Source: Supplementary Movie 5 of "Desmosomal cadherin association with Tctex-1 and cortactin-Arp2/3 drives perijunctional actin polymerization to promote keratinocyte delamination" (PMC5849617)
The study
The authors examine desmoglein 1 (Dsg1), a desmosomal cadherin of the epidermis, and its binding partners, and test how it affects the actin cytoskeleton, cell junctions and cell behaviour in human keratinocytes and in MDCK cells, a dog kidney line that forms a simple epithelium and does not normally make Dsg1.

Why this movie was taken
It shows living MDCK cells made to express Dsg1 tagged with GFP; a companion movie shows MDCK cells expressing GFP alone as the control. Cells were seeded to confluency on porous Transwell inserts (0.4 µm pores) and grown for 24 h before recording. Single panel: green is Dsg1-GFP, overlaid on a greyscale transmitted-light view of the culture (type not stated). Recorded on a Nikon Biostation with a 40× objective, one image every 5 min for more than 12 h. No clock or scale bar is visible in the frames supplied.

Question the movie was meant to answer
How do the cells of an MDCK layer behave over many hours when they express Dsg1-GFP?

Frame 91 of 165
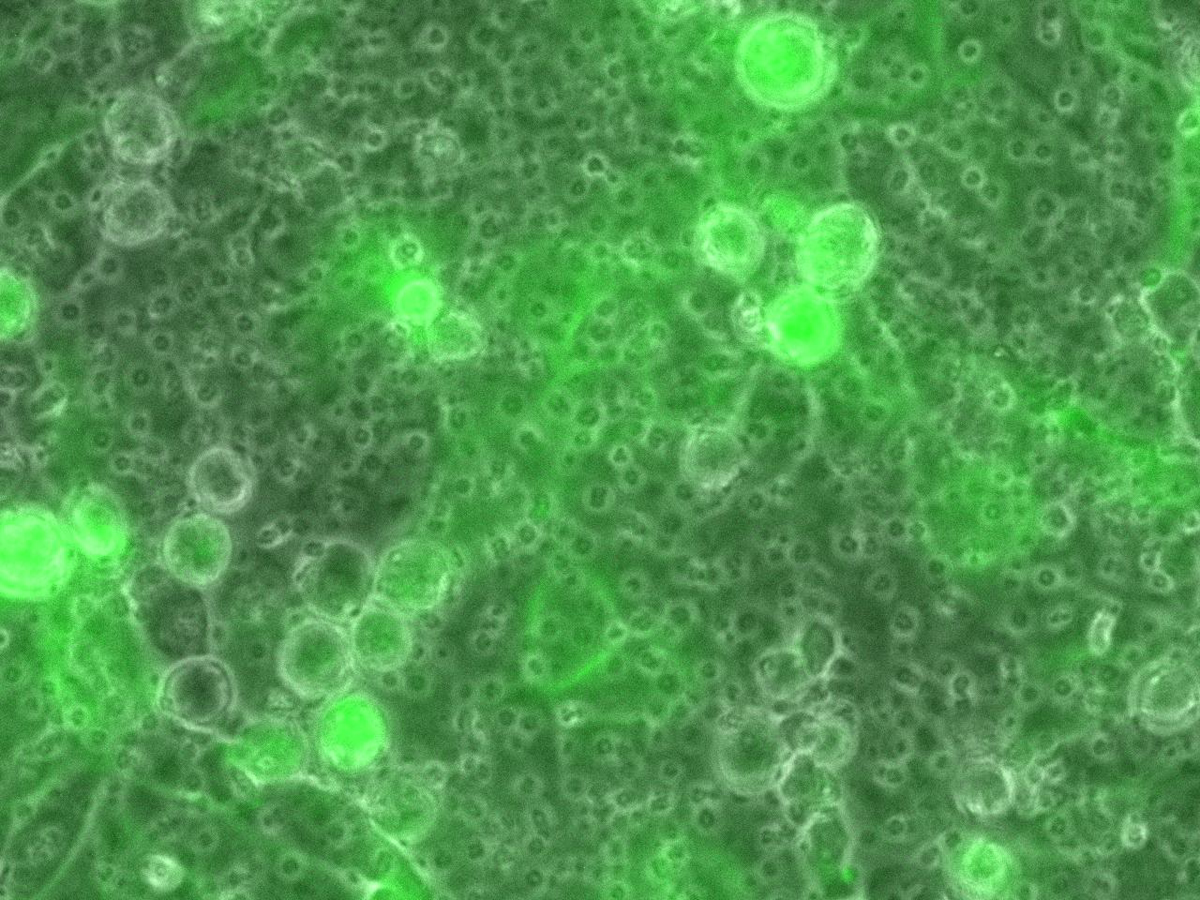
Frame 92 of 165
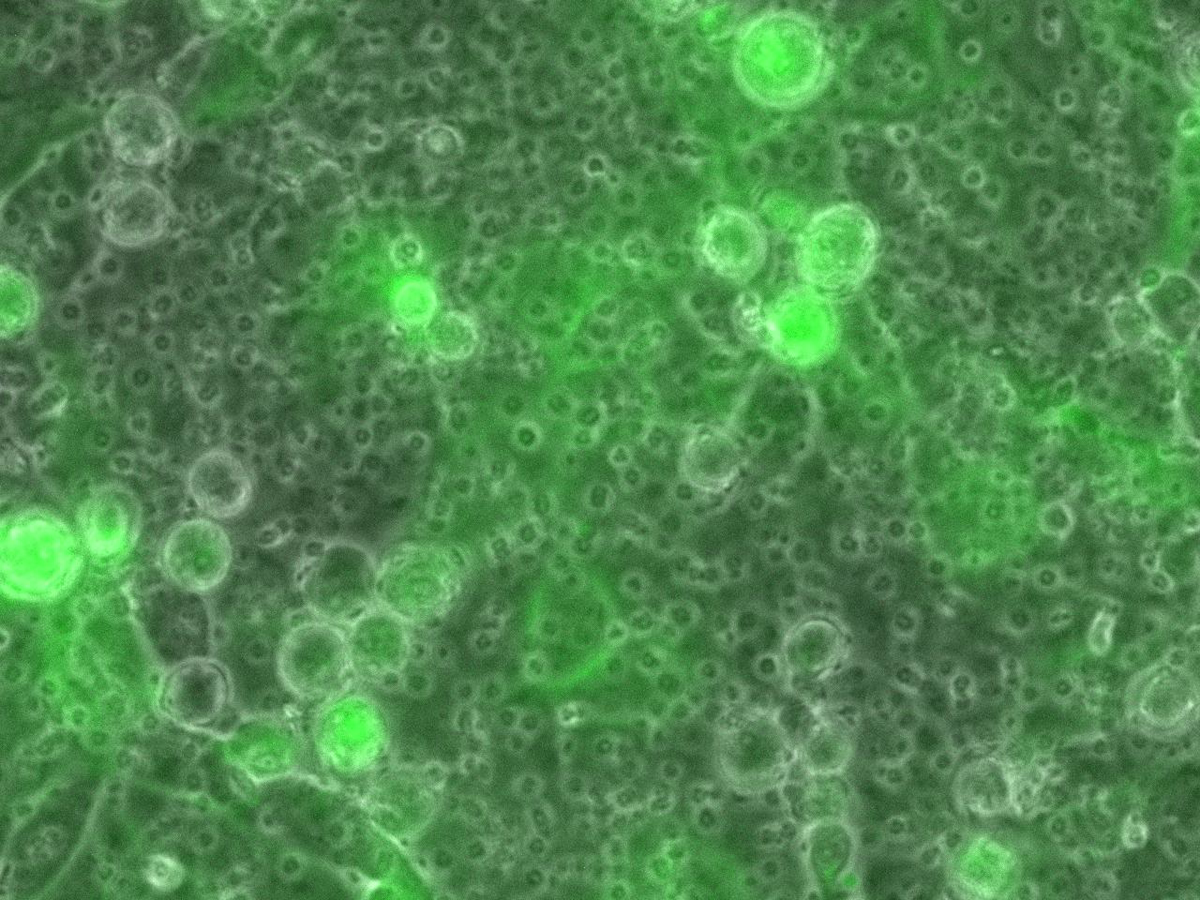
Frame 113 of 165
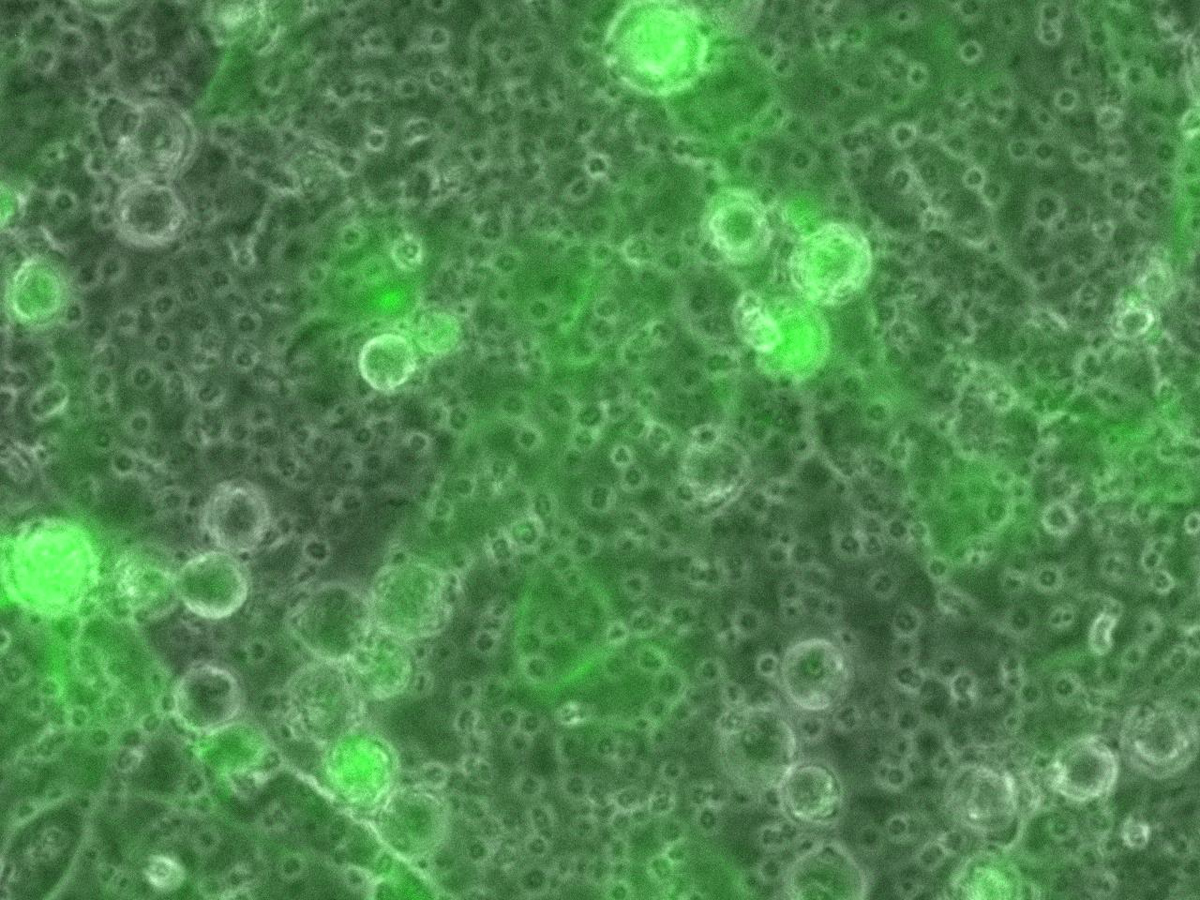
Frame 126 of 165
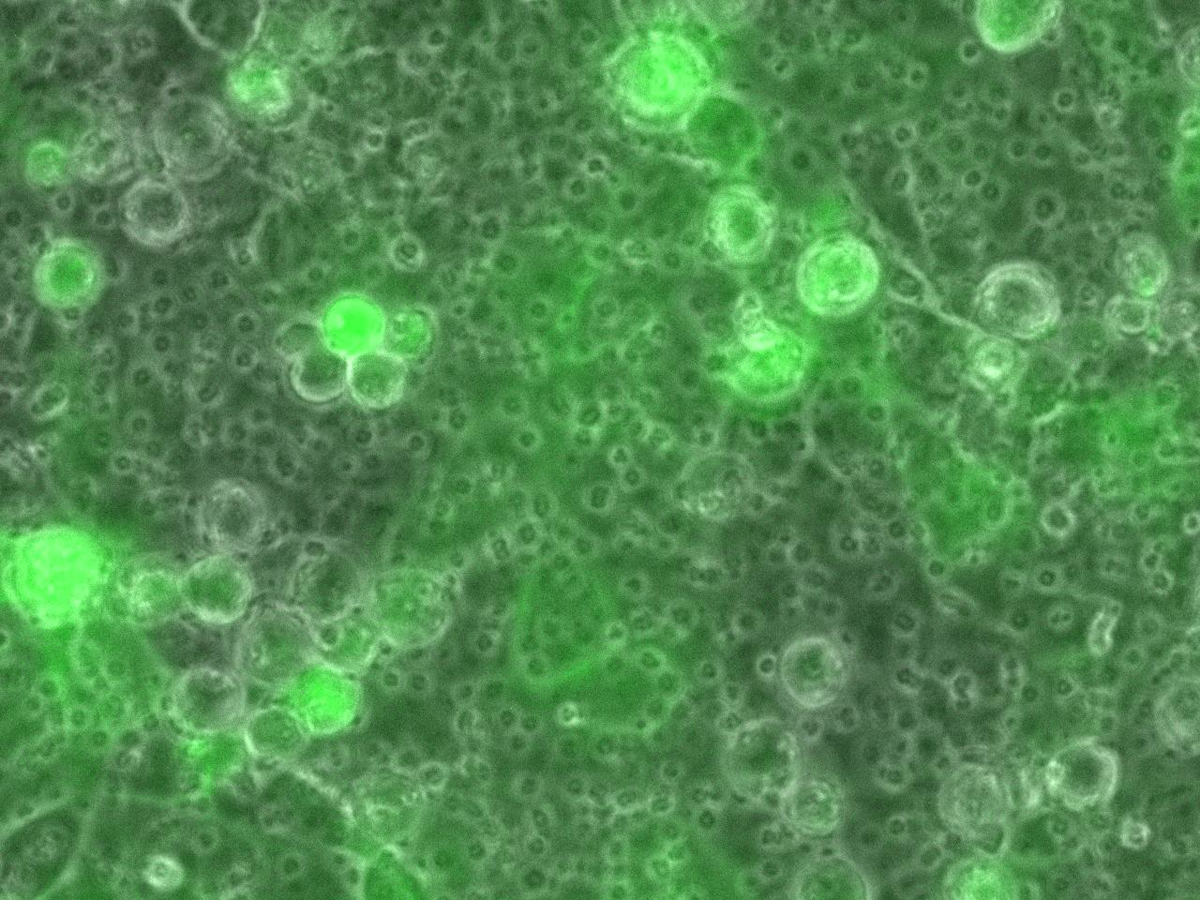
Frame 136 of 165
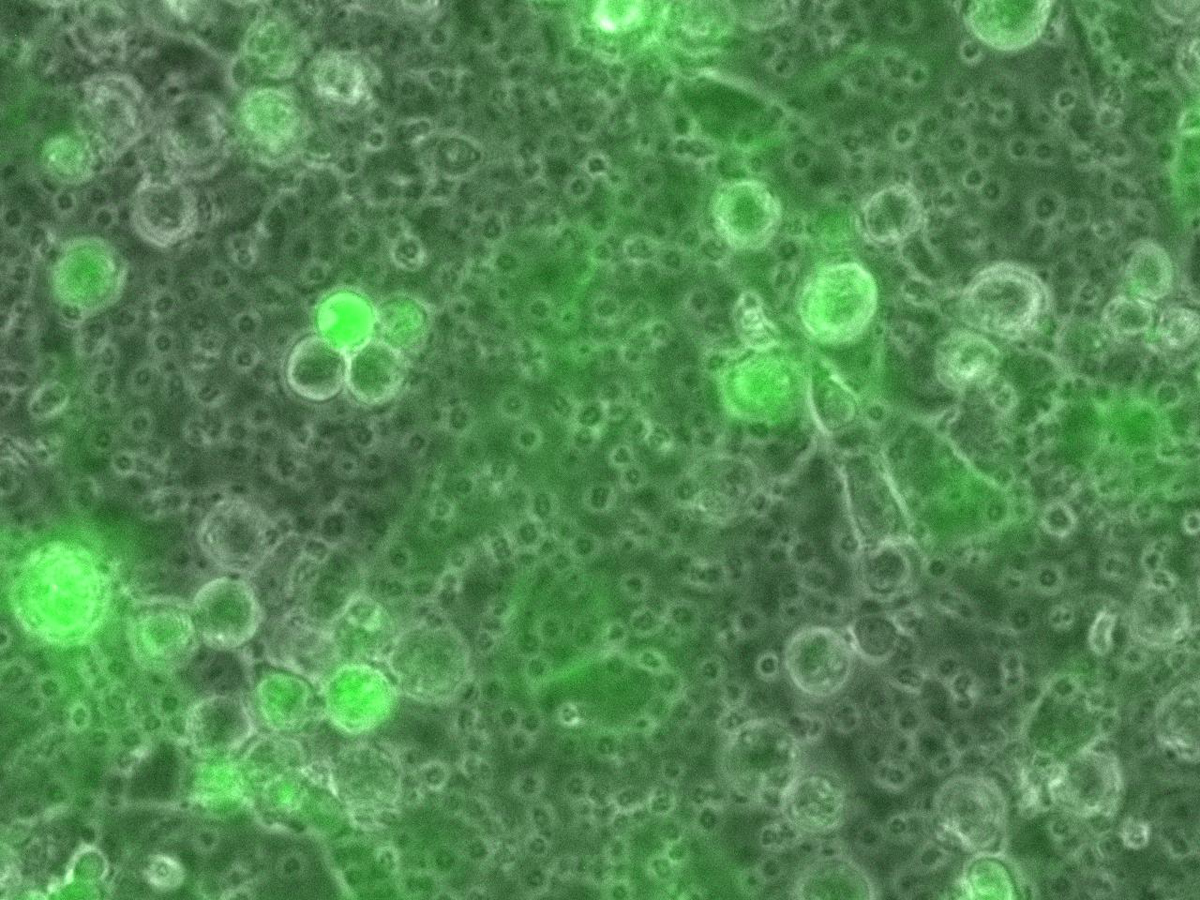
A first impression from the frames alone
Vacated areas do not visibly refill: sheet dewetting is an alternative to orderly extrusion. MDCK layers normally seal beneath extruding cells and close gaps. Here filter pores stay exposed to view and no advancing cell edge is clear in these dark areas over about 6 h, while rounded cells sit in groups and along persistent taut lines. That could be retraction of weakly anchored sheet patches from the filter, with cells balling up at the edges, rather than extrusion with closure below. Very flat unlabelled cells could be hidden by the pores.

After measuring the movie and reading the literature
Visible filter pores do not mean empty filter
Dark, pore-speckled patches in this kidney-cell layer look abandoned, but pores look just as clear where cells are labelled and flat cells later lift out of at least two such spots, so this movie cannot tell whether gaps stay open.

The test that would settle this claim, seeing whether a thin layer lies under the spheres, cannot be run on a single-plane movie. What can be tested is the first reader's evidence: filter pores stay in view, no edge advances, so the patches must be vacated.

The description is partly right. In frames 91-165 pores remain visible, no closing edge appears, and rounded cells lie in groups along taut lines.

The inference fails. Pores are visible over the whole field at frame 1 and in the GFP control. Among tiles undisturbed after frame 92, the 106 greenest and the 106 darkest have similar pore contrast (7.76 v 8.30) and stillness, and Dsg1-GFP outlines remain visible by eye in the centre at the end. Pores and stillness cannot separate covered from bare.

Two events within the window also show cells where the ground looked empty: an elongated cell lifts in the lower-right group at frame 94, and a chain of about three to four unlabelled bodies rises just above it at frames 133-136. Earlier, two smooth dark 'holes' at lower left contracted into spheres. The reader's own caveat about hidden flat cells is borne out at these sites.

The evidence is not all one way. These sites were chosen because something happened. Of 24 automatically listed disruptions viewed, only two, the same frame-94 event, were flat cells lifting; most were spheres shifting. Nothing rose from the middle of the upper-left patch. Pore patterns in the named patches changed more than in the centre (0.71 and 0.78 v 0.96), and disrupted tiles almost never regained their old pattern, though spheres confound both. I therefore put 'most of the dark area is still covered' at only 0.5, and substantial bare filter at 0.3.

The paper reports attached extrusion and shows a lower cell layer in Fig. 7a, from polarised monolayers rather than this field. Supplementary Fig. 8 shows no TUNEL positives, and cleaved caspase-3 only in cells collected from the medium, in all conditions. The nearest study opened saw basal sealing in about 30 minutes only with labelled neighbours and confocal planes, so a missing edge here is weak evidence.

What remains is modest: two sequences of linked cells peeling together (frames 41-49 and 133-151) in one movie. Contractile MDCK detachment is known elsewhere. Cause, mechanism and Dsg1 dependence are untested.

Verdict: a reading artefact of a transparent layer over pores; open gaps are neither shown nor excluded.

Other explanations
A. Patchy retraction leaving substantial bare filter (about 0.3): for - linked cells peel and ball up, no closing front seen, old pore pattern seldom returns (0-1 of 51-68 tiles), named patches changed more. Against - pores are equally visible where green is high, two 'bare' sites held cells; bare filter never identified.
B. Extrusion with sealing below (about 0.45; overlaps the best explanation): for - paper's X-Z image has a cell layer below, known for MDCK. Against - no seal seen in this movie and linked peeling is unlike single-cell extrusion.
C. Death or phototoxicity as main cause (about 0.15): for - cells stay round for up to about 10 h; Supplementary Fig. 8d shows a faint cleaved caspase-3 band in cells harvested from the medium, in all three conditions. Against - TUNEL images show no positives and total lysates no cleaved band; GFP control shows little rounding. Neither assay is on this movie.
D. Mitosis (<0.05): rounding lasts hours.
E. Focus change as full explanation (<0.05): real around fr 40-60, but does not produce lifting cells.

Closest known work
Nearest opened: PMC7810754, MDCK apoptotic extrusion with basal lamellipodial sealing in about 30 min, seen with labelled neighbours and confocal planes. Same: cells leaving an MDCK layer and the closure question. Different: laser-induced apoptosis; our movie cannot see the basal plane. PMC5849617 (opened): same movie, attached extrusion. PMC6398478 (opened): contractile detachment of MDCK monolayers in alginate tubes over days; same kind of idea, different geometry and time scale. PMC13469578 (opened): model of spontaneous holes, citing MDCK on soft gels; no Dsg1, filter or rounded attached cells in the passages read. PMC4309897 and PMC11378474: abstract openings only. Left as new: at most, two visible linked-peeling sequences in one Dsg1-GFP movie (fr 41-49, 133-151); no new claim about open gaps.

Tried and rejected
Stillness as a sign of bare filter: covered centre and pre-detachment chain are as still, and high- and low-green tiles do not differ clearly. Pattern correlation before/after: spheres and focus confound it, and it partly runs against my reading. Later-disruption tiles and automatic event list: mostly moving spheres, so not a count of hidden cells. Circle counts: detect pores. Green loss: falls in labelled areas too. First registration run gave no output, redone at half resolution. Removed from my first draft: the statement that pore pattern is unchanged after events, which my data do not support.

